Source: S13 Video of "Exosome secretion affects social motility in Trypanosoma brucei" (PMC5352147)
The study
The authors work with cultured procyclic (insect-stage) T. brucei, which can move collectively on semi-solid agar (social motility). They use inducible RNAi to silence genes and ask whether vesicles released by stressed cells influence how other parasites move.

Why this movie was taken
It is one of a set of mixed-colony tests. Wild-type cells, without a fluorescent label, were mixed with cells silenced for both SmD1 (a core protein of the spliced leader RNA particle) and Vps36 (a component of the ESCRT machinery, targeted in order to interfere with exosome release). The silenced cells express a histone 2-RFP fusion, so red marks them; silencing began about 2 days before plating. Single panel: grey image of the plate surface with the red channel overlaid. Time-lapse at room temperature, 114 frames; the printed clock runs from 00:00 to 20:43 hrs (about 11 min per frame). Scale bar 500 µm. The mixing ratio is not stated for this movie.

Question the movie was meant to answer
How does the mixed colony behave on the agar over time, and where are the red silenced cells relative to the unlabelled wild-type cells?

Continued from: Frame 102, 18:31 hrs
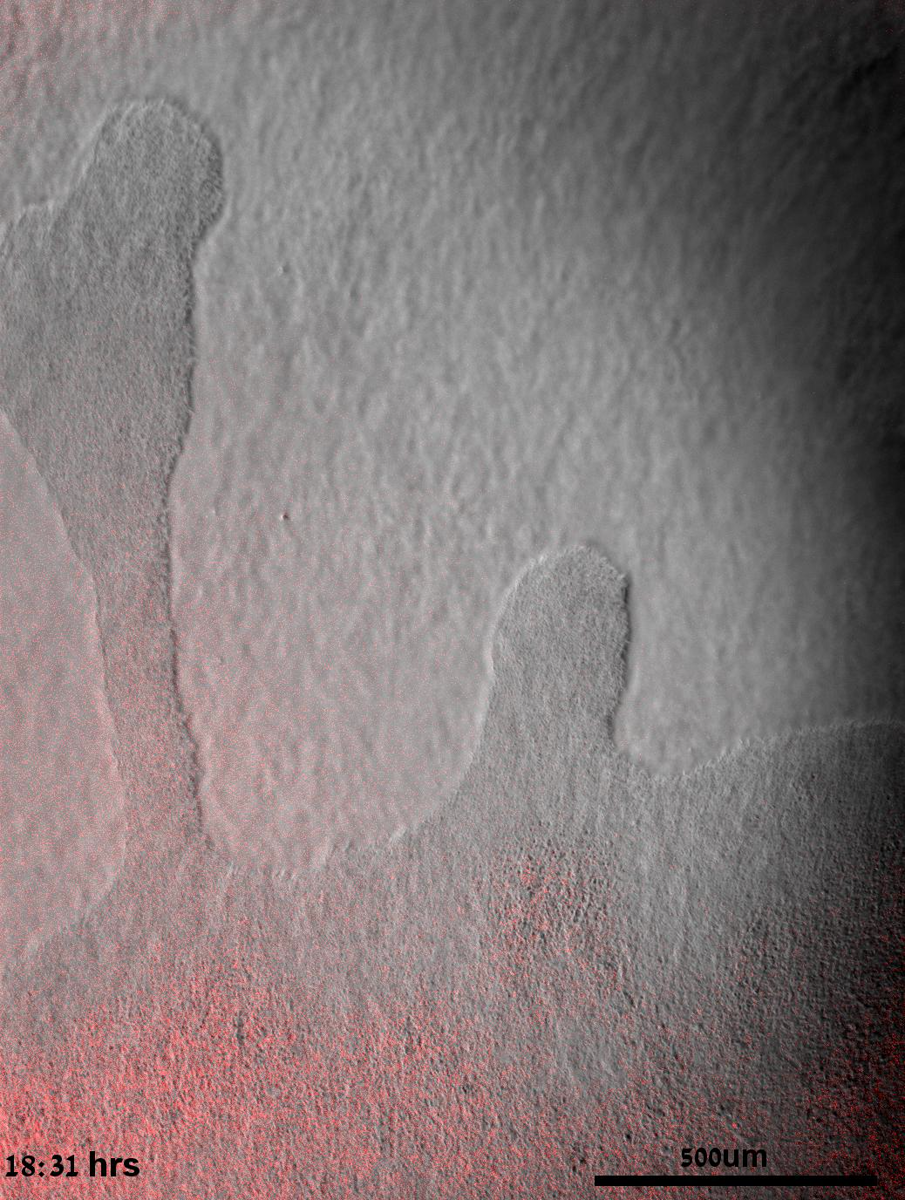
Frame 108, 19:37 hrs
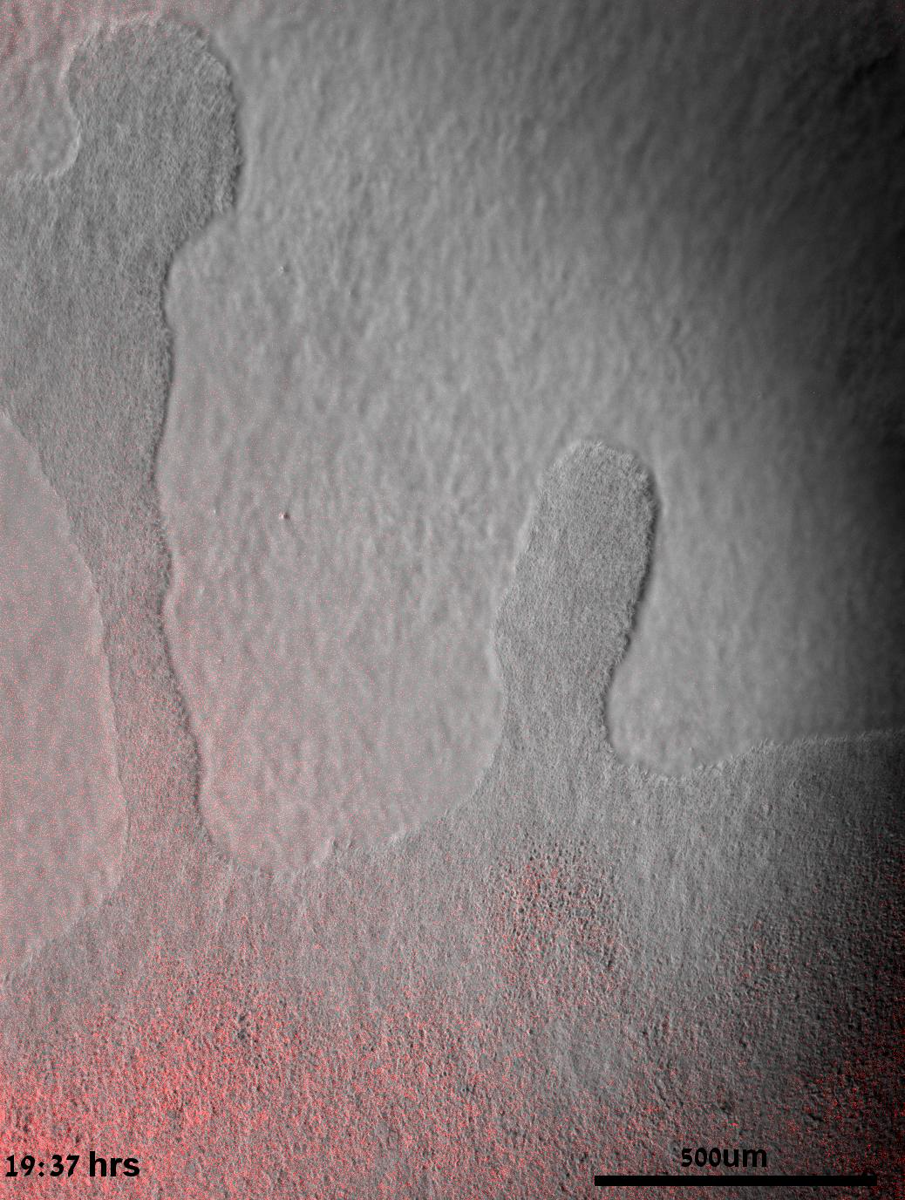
The two projections have swapped pace, probably because the older column's cells are spreading into its head while the younger still draws freely on the rim. The older tip gains about 145 µm in 66 minutes (2.2 µm/min, down from 3–4), its leading finger swells to about 300 µm wide, and its neck thins to roughly 100–110 µm, which may limit resupply. The shoulder on its outer flank also moves forward, while the finger curls round a rounded bay of bare agar between them. This supports the split I suspected, though the shoulder leaves the field.

The younger tip gains about 185 µm (2.8 µm/min) and a waist forms at its base. The rim on its far side recedes by 10–20 µm, again suggesting recruitment. The column leans away from its older neighbour, but the older head bulges toward it, so mutual avoidance is not supported; a local turning bias would also fit.

The histone-RFP patch and border still do not advance, so silenced cells remain visibly uninvolved.

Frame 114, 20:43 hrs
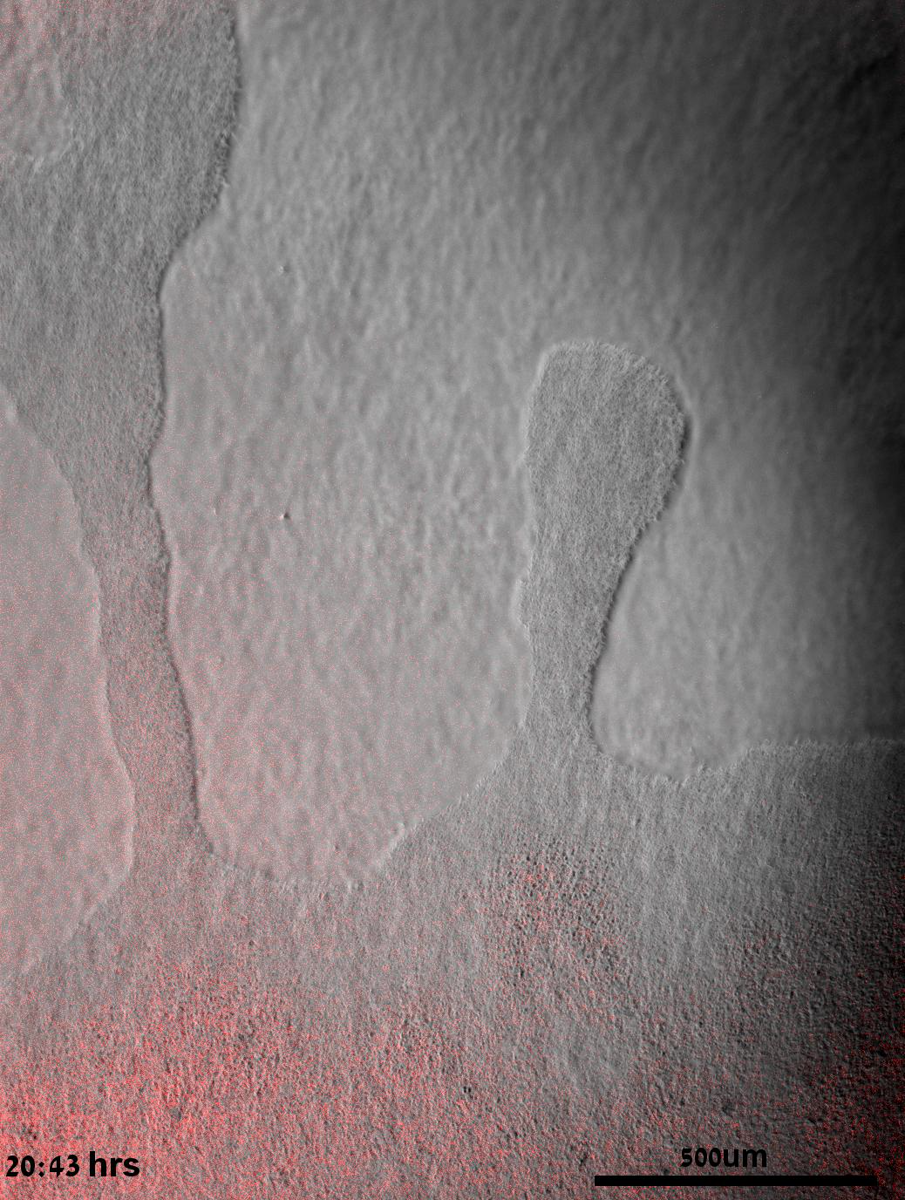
The younger projection keeps migrating while its cells gather in the head, so it now repeats the older one's club form. Its tip gains about 175 µm in 66 minutes (2.7 µm/min, essentially unchanged), its head swells to roughly 290 µm, and its neck thins from about 190 to 110 µm. That is as narrow as the older neck, yet there is no slowing, which weakens my idea that a thin neck limits the advance; cells already in the head probably sustain it. The rim between the projections recedes by roughly 30–60 µm in places, consistent with recruitment.

The younger head bulges away from its neighbour, whose facing flank has stopped spreading. Avoidance remains possible, but so does a turning bias. The older tip leaves the field, so its speed can no longer be judged.

The histone-RFP patch and border stay behind to the end. Wild-type-rich groups have migrated out of a mixed colony without visibly recruiting silenced cells; poor motility remains sufficient to explain this.

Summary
Procyclic trypanosomes swim individually within a thin fluid film, but colonise agar when many cells push its edge outward together. At 00:00 the mixed colony already had a rim poor in histone-RFP nuclei, so wild-type cells probably dominated its edge. From the first hour this rim deepened steadily inward, as silenced cells thinned out through displacement, outgrowth, death or partly RFP fading. The front held still until about 04:13, crept roughly 10 µm by 07:42 and about 20 µm more by 10:27. After 12:17 one sector bulged abruptly, and by 14:40 it was a projection advancing near 4 µm/min, somewhat slower than the mean of 0.41 mm/h (about 7 µm/min) measured at 27 °C in other work (PMC7987620). A second emerged between about 16:19 and 17:03 and still advanced near 2.7 µm/min at the end. Both developed broad heads and necks thinning to roughly 100–110 µm, while the rim beside them receded, suggesting that they drew cells from it. The dense silenced populations stayed behind throughout. Selective recruitment of motile rim cells explains this most simply; directed repulsion was neither shown nor excluded.

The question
The movie answers the descriptive question largely, and the mechanistic one only partly. The mixed colony barely expands for hours, then sends out two projections of mostly unlabelled, presumably wild-type, cells. Silenced cells remain behind the rim and projection bases. The frames at 00:00 and 04:13 show the early separation, 13:12 the first bulge, and 17:03 and 20:43 both outgrowths without resolvable RFP nuclei in their heads. The older neck is slightly richer in RFP than the agar beside it, so a few silenced cells may be there; the younger column shows none. Silenced cells thus did not prevent group migration. In other work SmD1-depleted cells shed exosomes that repel (PMC8807625). In the companion SmD1-only mixture (S11), labelled cells do enter the projections, behind an unlabelled margin, so the outcome differs; but reporter, timing and perhaps ratio differ too. Whether impaired exosome release permitted migration here needs matched wild-type-only, SmD1-only and Vps36-only mixtures.

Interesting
1. Separation preceded migration: the RFP-poor rim deepened between 00:00 and 04:13 behind a fixed front. A motile-cell rim may be a prerequisite for outgrowth, but the delay could equally be the time needed to build a repellent pH gradient, as proposed elsewhere (PMC8807625). I am confident of the order, but not of causation. Label wild-type cells in a second colour, mix in a paralysed but unstressed flagellar mutant, and vary the buffering.

2. Projections kept advancing as their necks thinned, and the younger held its speed with a neck near 110 µm. The head may propel itself once filled. In the companion mixture S11 a head pinches off and the detached group still travels at about 2 µm/min, so autonomy is possible, though it is not shown here. Cut the neck, or photoconvert rim cells and measure their entry.

3. A silenced patch stayed in place beneath the second projection (17:03, 20:43), dimming in RFP but keeping a coarser lawn than the fine-textured columns. Similar coarse texture appears inside a wild-type group in S10, so it may mark crowding or depth rather than silencing. Its persistence is clear, but the cell state is uncertain. High-magnification imaging of flagellar beating and a viability dye would test this.

